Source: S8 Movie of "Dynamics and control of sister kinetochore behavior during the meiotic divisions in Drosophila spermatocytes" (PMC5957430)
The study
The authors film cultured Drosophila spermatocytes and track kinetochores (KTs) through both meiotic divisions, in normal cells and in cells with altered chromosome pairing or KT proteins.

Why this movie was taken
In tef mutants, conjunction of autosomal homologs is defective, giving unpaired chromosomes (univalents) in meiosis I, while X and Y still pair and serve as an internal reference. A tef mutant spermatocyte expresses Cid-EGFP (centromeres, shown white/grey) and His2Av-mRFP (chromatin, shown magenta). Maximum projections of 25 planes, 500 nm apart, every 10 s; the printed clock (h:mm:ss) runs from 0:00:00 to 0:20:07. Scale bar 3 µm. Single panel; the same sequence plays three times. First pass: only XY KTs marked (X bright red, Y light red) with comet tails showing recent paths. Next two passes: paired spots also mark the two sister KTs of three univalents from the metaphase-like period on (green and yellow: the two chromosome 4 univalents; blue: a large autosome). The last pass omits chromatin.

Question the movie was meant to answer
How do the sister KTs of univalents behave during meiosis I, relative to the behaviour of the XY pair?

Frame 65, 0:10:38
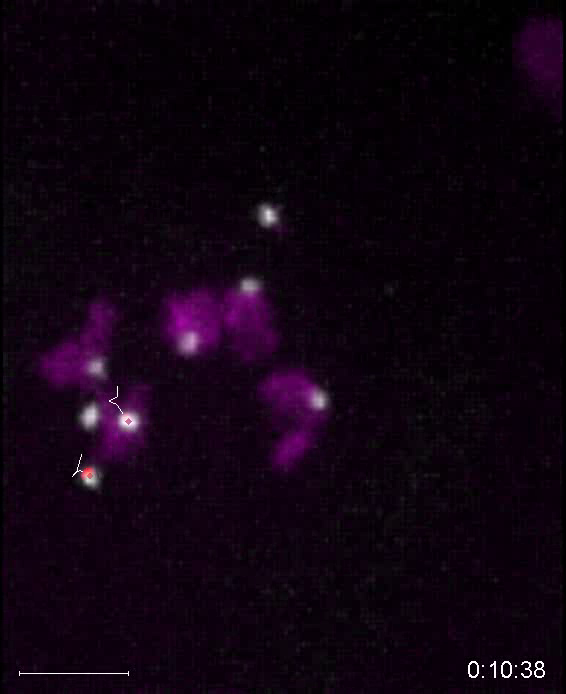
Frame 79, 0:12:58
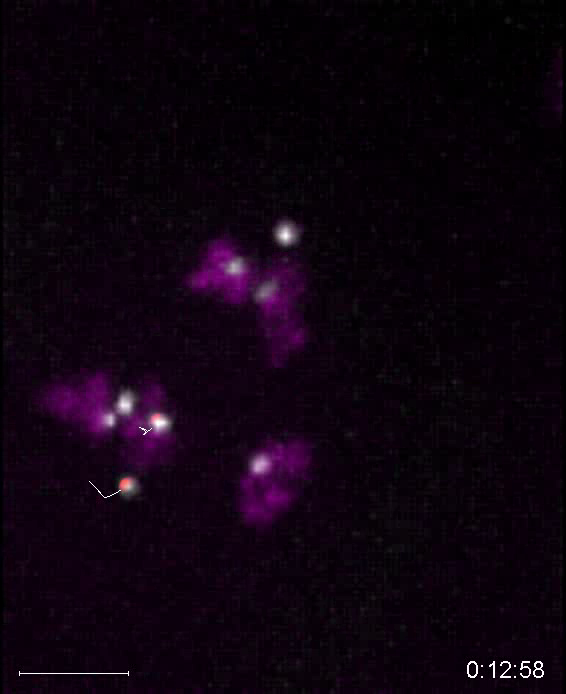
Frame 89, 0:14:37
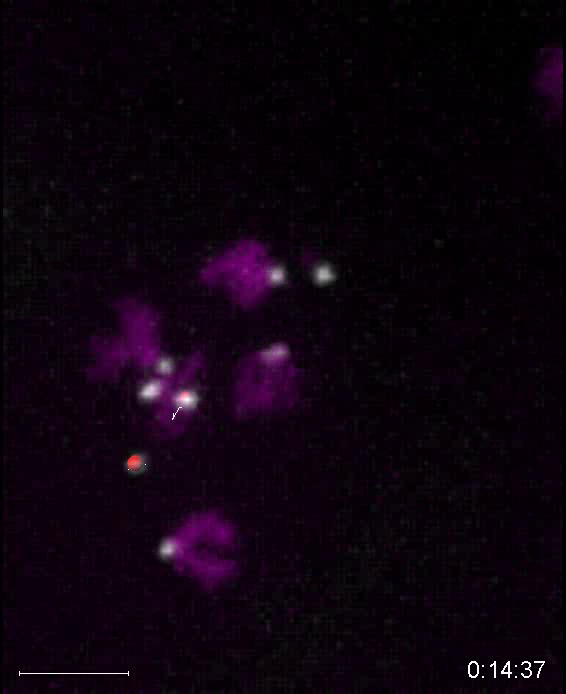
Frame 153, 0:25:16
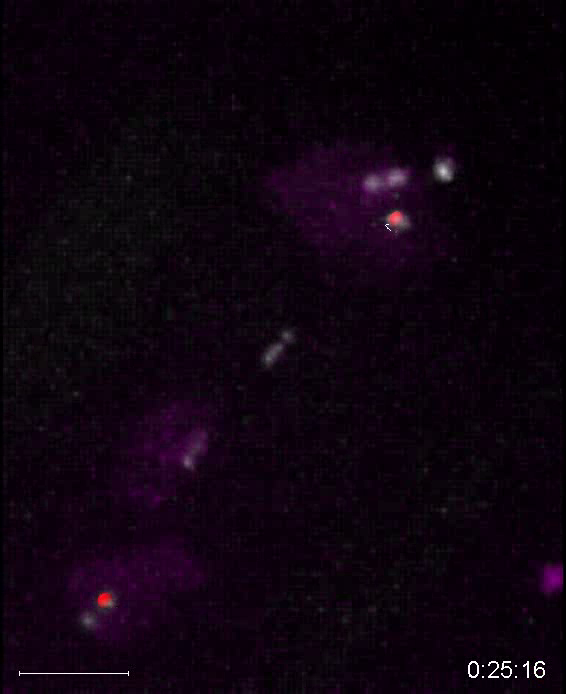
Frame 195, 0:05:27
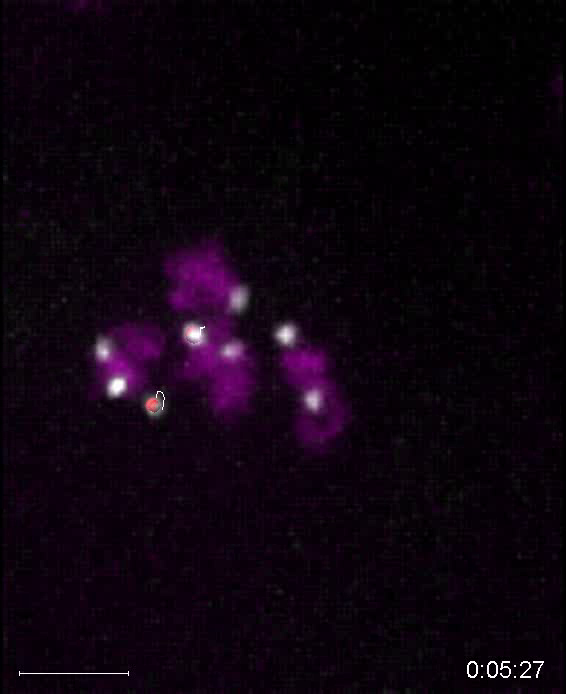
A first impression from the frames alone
Laggards part faster than the spindle elongates, as their stretched sister centromeres close up. Seen: the two laggards are about 1.5 µm apart at 19:07, 3.5 µm at 25:16, 4.3 µm at 26:25, 6.2 µm at 28:45 and 8.5 µm at 31:04. From 26:25 to 31:04 their spacing grows about 4 µm, while X-Y spacing grows only about 2.5 µm. Over the same time both stretched Cid-EGFP bars shorten to compact spots, and both laggards end about 4 µm short of the sex chromosome on their side. Passive carriage by spindle elongation does not easily explain this. Inference: each bipolar tug-of-war is resolved late, when one sister attachment is lost or weakens, and the intact pair then follows the winning pole. Attachment correction or detachment would then continue in late anaphase I, so an apparently equational attachment can end as a reductional outcome. Poleward force persisting while cohesion recoils is unusual enough to quantify.

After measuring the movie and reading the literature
Stretched lagging chromosomes relax as they part
In one fly sperm-forming cell lacking normal chromosome pairing, two chromosomes stranded mid-spindle part faster than the sex chromosomes beyond them, and one of the two drifts clearly toward its side while its stretched twin centromeres close up.

First, what could not be tested or came out against the idea. Poles, microtubules and attachments are not labelled, so no cause was tested. Coupling between closing sisters and movement toward one side holds in one of two laggards, and even there r falls from -0.89 to -0.29 once slow trends are removed; in the other it has the opposite sign. In the mnm movie the one testable univalent did not approach the outer kinetochore on its side.

What is seen is sound. In one tef spermatocyte two unpaired chromosomes lag between X and Y. From about 1585 to 1900 s X-Y grows 2.75 µm while the gap between laggards grows 4.5 µm (tracks). The authors' sister markers show both laggards closing, from 0.74 to 0.33 and from 0.53 to 0.28 µm. The chromosome 4 univalent nears Y by about 1.5 µm, which elongation alone cannot give. Its spot brightens as it shortens while a control spot in the same cell dims, so it is probably merging, not turning in depth. The large autosome makes one 0.6 µm step toward X, starting before its closing is clear, then keeps its distance. Its shortening could be rotation.

Closing is gradual, over 70-310 s, so 'recoil' is too strong. In mnm, two of two stretched univalents close while parting. The control movie ends too early to test this stage.

The closing is already published. Fig 7D plots it for this cell and Fig 7C shows the laggards near and then far apart. The text attributes it to remaining cohesion after pulling forces collapse in telophase, and notes that unstretched univalents are slowly carried poleward in cytokinesis. Fig 5 shows only speeds and tracks. Laggard spacing, and its relation to closing, was not found in what I read.

The best account is gradual loss of opposing force, with each laggard going with the half it already occupied (about 60%). Loss or correction of one attachment (about 20%) is favoured by the 90-170 s stagger but not by gradual closing or by the lower laggard. Furrow or midzone transport (about 15%) is open, because cell edges were not resolved. 'Attachment correction in late anaphase' is thus an untested inference, and the stage is telophase-like.

The nearest known result is C. elegans spermatocytes, where the unpaired X stretches, then rounds up as it resolves to one side, with laser-cut support for tug-of-war. What remains new is resolved sister centromeres in a fly univalent, measured in one cell: a modest new case of a known kind.

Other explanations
1. Loss or correction of one sister's attachment resolves each tug-of-war (first reader), about 20%. For: staggered starts; the upper trailing sister nears Y slightly faster than the leader in 1740-1825 s (0.41 v 0.27 µm/min; about equal, 0.31 v 0.29, in 1680-1740 s); worm laser-cut precedent. Against: closing is gradual, not a snap. Coupling holds in 1 of 2 laggards: upper r = -0.89 raw, -0.55 after linear and -0.29 after quadratic detrending; lower r = 0.03 raw and +0.68 and +0.27 detrended, the opposite sign. Lower motion begins (1480 s) before its closing is clear (step 1580 s, hinge 1515 s). No Aurora B or attachment marker. 'Correction' is untested.
2. Furrow, cytoplasmic flow or midzone transport, about 15%. For: timing; unstretched class II univalents are slowly carried poleward in cytokinesis. No furrow could be resolved, either way.
3. Pure spindle elongation: not enough alone, because the upper laggard nears Y by 1.5 µm; enough, with a 0.6 µm step, for the lower one.
4. Depth rotation or tracking artefact, about 5% overall: disfavoured for the upper laggard, open for the lower one's small shortening.

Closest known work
Nearest: PMC7101234 (passages read), C. elegans spermatocytes. The unpaired lagging X stretches in anaphase I (shape 1.4), rounds up (1.0) as it resolves to one side; one-sided cuts send it the other way. Same: univalent under two-way pull, relaxing as it goes to one side. Differs: holocentric worm chromosome; microtubules imaged there. Left as new: resolved sister centromeres in a monocentric fly univalent, and the numbers for one cell.
PMC8629432 (passages read): human mitosis; lagging kinetochores, some stretched and recoiling, corrected in anaphase with Aurora B. Differs: mitosis, within-kinetochore distortion; stretched ones were less often corrected (50% v 86%).
PMC4847790 (passages read): mnm/snm/tef telophase bridges presumed lagging univalents.
PMC6538143 (passages read): premature bivalent splitting; not this event.
PMC4412107 and PMC8595645: search openings only.

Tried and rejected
Two-Gaussian fits of raw spots were noisy, so the authors' spots were used. Correlation of velocity with closing rate was weak (r = -0.20 upper, -0.36 lower). The circular-shift comparison is not a sound significance test on trending series and is not used as proof. Abrupt recoil rejected: hinge beats step in both. Furrow not resolved. S7 tracking failed after about frame 392. Coupling as a property of both laggards rejected.

